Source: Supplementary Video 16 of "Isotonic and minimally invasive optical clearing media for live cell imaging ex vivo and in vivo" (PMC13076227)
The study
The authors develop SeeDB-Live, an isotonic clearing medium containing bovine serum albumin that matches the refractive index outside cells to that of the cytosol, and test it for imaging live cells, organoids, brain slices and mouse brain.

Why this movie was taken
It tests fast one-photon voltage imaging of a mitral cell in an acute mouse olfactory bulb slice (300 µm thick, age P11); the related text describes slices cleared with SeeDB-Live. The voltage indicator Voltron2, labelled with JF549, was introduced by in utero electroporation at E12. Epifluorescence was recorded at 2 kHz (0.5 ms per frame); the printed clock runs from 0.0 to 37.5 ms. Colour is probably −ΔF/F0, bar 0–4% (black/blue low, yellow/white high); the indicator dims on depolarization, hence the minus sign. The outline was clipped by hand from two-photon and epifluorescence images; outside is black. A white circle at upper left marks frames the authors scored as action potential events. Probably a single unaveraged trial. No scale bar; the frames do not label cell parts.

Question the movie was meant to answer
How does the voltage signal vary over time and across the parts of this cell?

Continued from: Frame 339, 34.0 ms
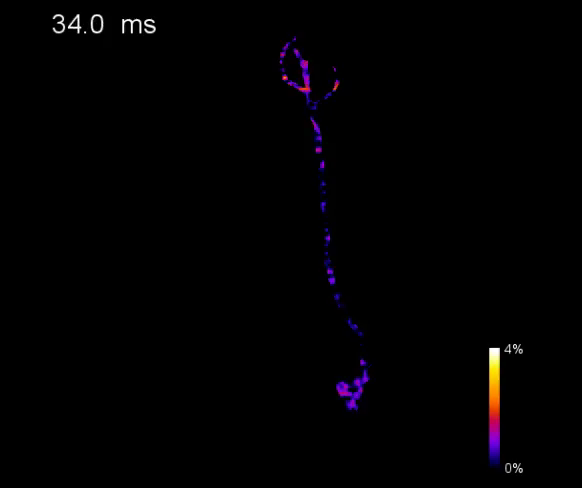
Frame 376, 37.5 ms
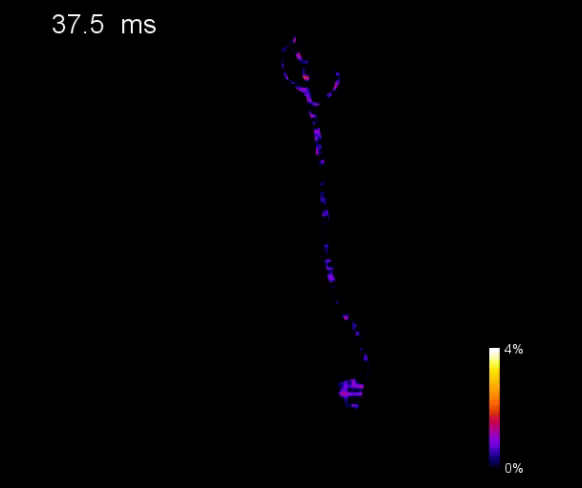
The mitral cell ends the recording subthreshold, recovering from its third spike, with no new event scored. The soma thins to an average of about 0.1% by 35.5-36.0 ms, apart from one strip near 1%, then partly refills to nearly 0.4% at 37.0-37.5 ms. The primary dendrite stays near zero along much of its length, and the tuft settles at about 0.2-0.3% on average.

This could be a brief afterhyperpolarization that begins to wear off about 7 ms after spike onset, though the change is close to flicker and the 0% floor hides any undershoot. At the same delay after the first two spikes the soma read about 0.2-0.25%, so the three recoveries do not differ enough to show whether potassium conductance builds up. No fourth spike is due yet: only 8 ms have passed, against earlier intervals of 12.5-13 ms.

The base of the looping branch holds near 1% on average, with brighter spots, until 36.0 ms, then falls within one sample. Independent sample noise explains that poorly, but slow noise or a local EPSP could, and no broader tuft depolarization follows.

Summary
A mitral cell carries odour input from its glomerular tuft down a primary dendrite to the soma, and its spikes can travel back up into the tuft. Voltron2 dims on depolarization, so higher mapped values should mean depolarized membrane.

Three events were scored, starting at 4.0, 16.5 and 29.5 ms and each marked for about 2.5-3 ms. In the first two, the soma end rose first, to about 1.2% on average with patches near 2%, and the tuft followed by about 1 ms at half height, with spots nearing 4%. This favours initiation near the soma, probably in the axon initial segment, followed by backpropagation. In the third, soma and tuft rose within one sample, so its origin is unclear. Each time the soma repolarized before the tuft, probably through potassium channels, and the tuft mostly subsided about 4.5-5.5 ms after onset. The signal lasted about as long in the tuft as in the soma, 2.6-2.8 ms at half height, so the tuft's spike was delayed rather than prolonged.

Between events the cell was subthreshold. Low somatic readings may include afterhyperpolarization, but the 0% floor hides it. Membrane recovery under steady drive could pace the 12.5-13 ms intervals.

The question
The movie answers this partly. Over time the answer is fairly clear: three transient depolarizations involve soma, primary dendrite and tuft, separated by low, flickering signal (compare 10.5 and 37.5 ms with 4.0-6.5, 16.5-19.0 and 29.5-32.0 ms). Across the cell, the tuft gives the largest and latest-ending signal, as at 19.0 ms, when its central branch averages about 2.3%, with spots at 3-4%, and the soma about 0.8%. The mid-dendrite is weakest.

The movie resolves an end-to-end delay in the first two spikes but not a front travelling smoothly along the dendrite. Nor do percentages give relative voltage, because background light and indicator response may differ between compartments, and single-trial noise limits small signals. Signal duration also includes Voltron2's own response time.

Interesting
The tuft lagged the soma by about 1.2, 1.0 and 0.3 ms at half-rise, and by 1.0, 1.0 and 0.4 ms at half-fall. Backpropagation delay explains the first two without weaker distal potassium conductance or spike-triggered synaptic input, though small contributions from these are not excluded. I am fairly confident of the lag in those two. Paired soma-tuft recordings would test the order, and glutamate-receptor blockers would test for synaptic input.

The third spike was larger in the dendrite and tuft than the first two, but not in the soma, and its tuft lag was shortest. The base of the looping branch had begun to rise at 28.5 ms, a sample before the soma. The tuft was also raised before the first spike (1.5-3.0 ms), but no broad rise preceded the second. Tuft EPSPs may sometimes help reach threshold or shift initiation distally. Confidence is low, as noise or drift could mimic this. Olfactory nerve stimulation with spike-aligned averaging and faster sampling would test it.

The intervals were nearly equal, about 80 Hz, far above the 1-8 Hz regular spontaneous firing reported for mitral cells in mouse slices (PMC11275187). Strong drive or a burst is therefore likely; in rat mitral cells, fast afterhyperpolarization helps sustain bursts (PMC8982644). Confidence is low with two intervals. Longer recordings with current injection, with and without synaptic blockers, would test intrinsic pacing.

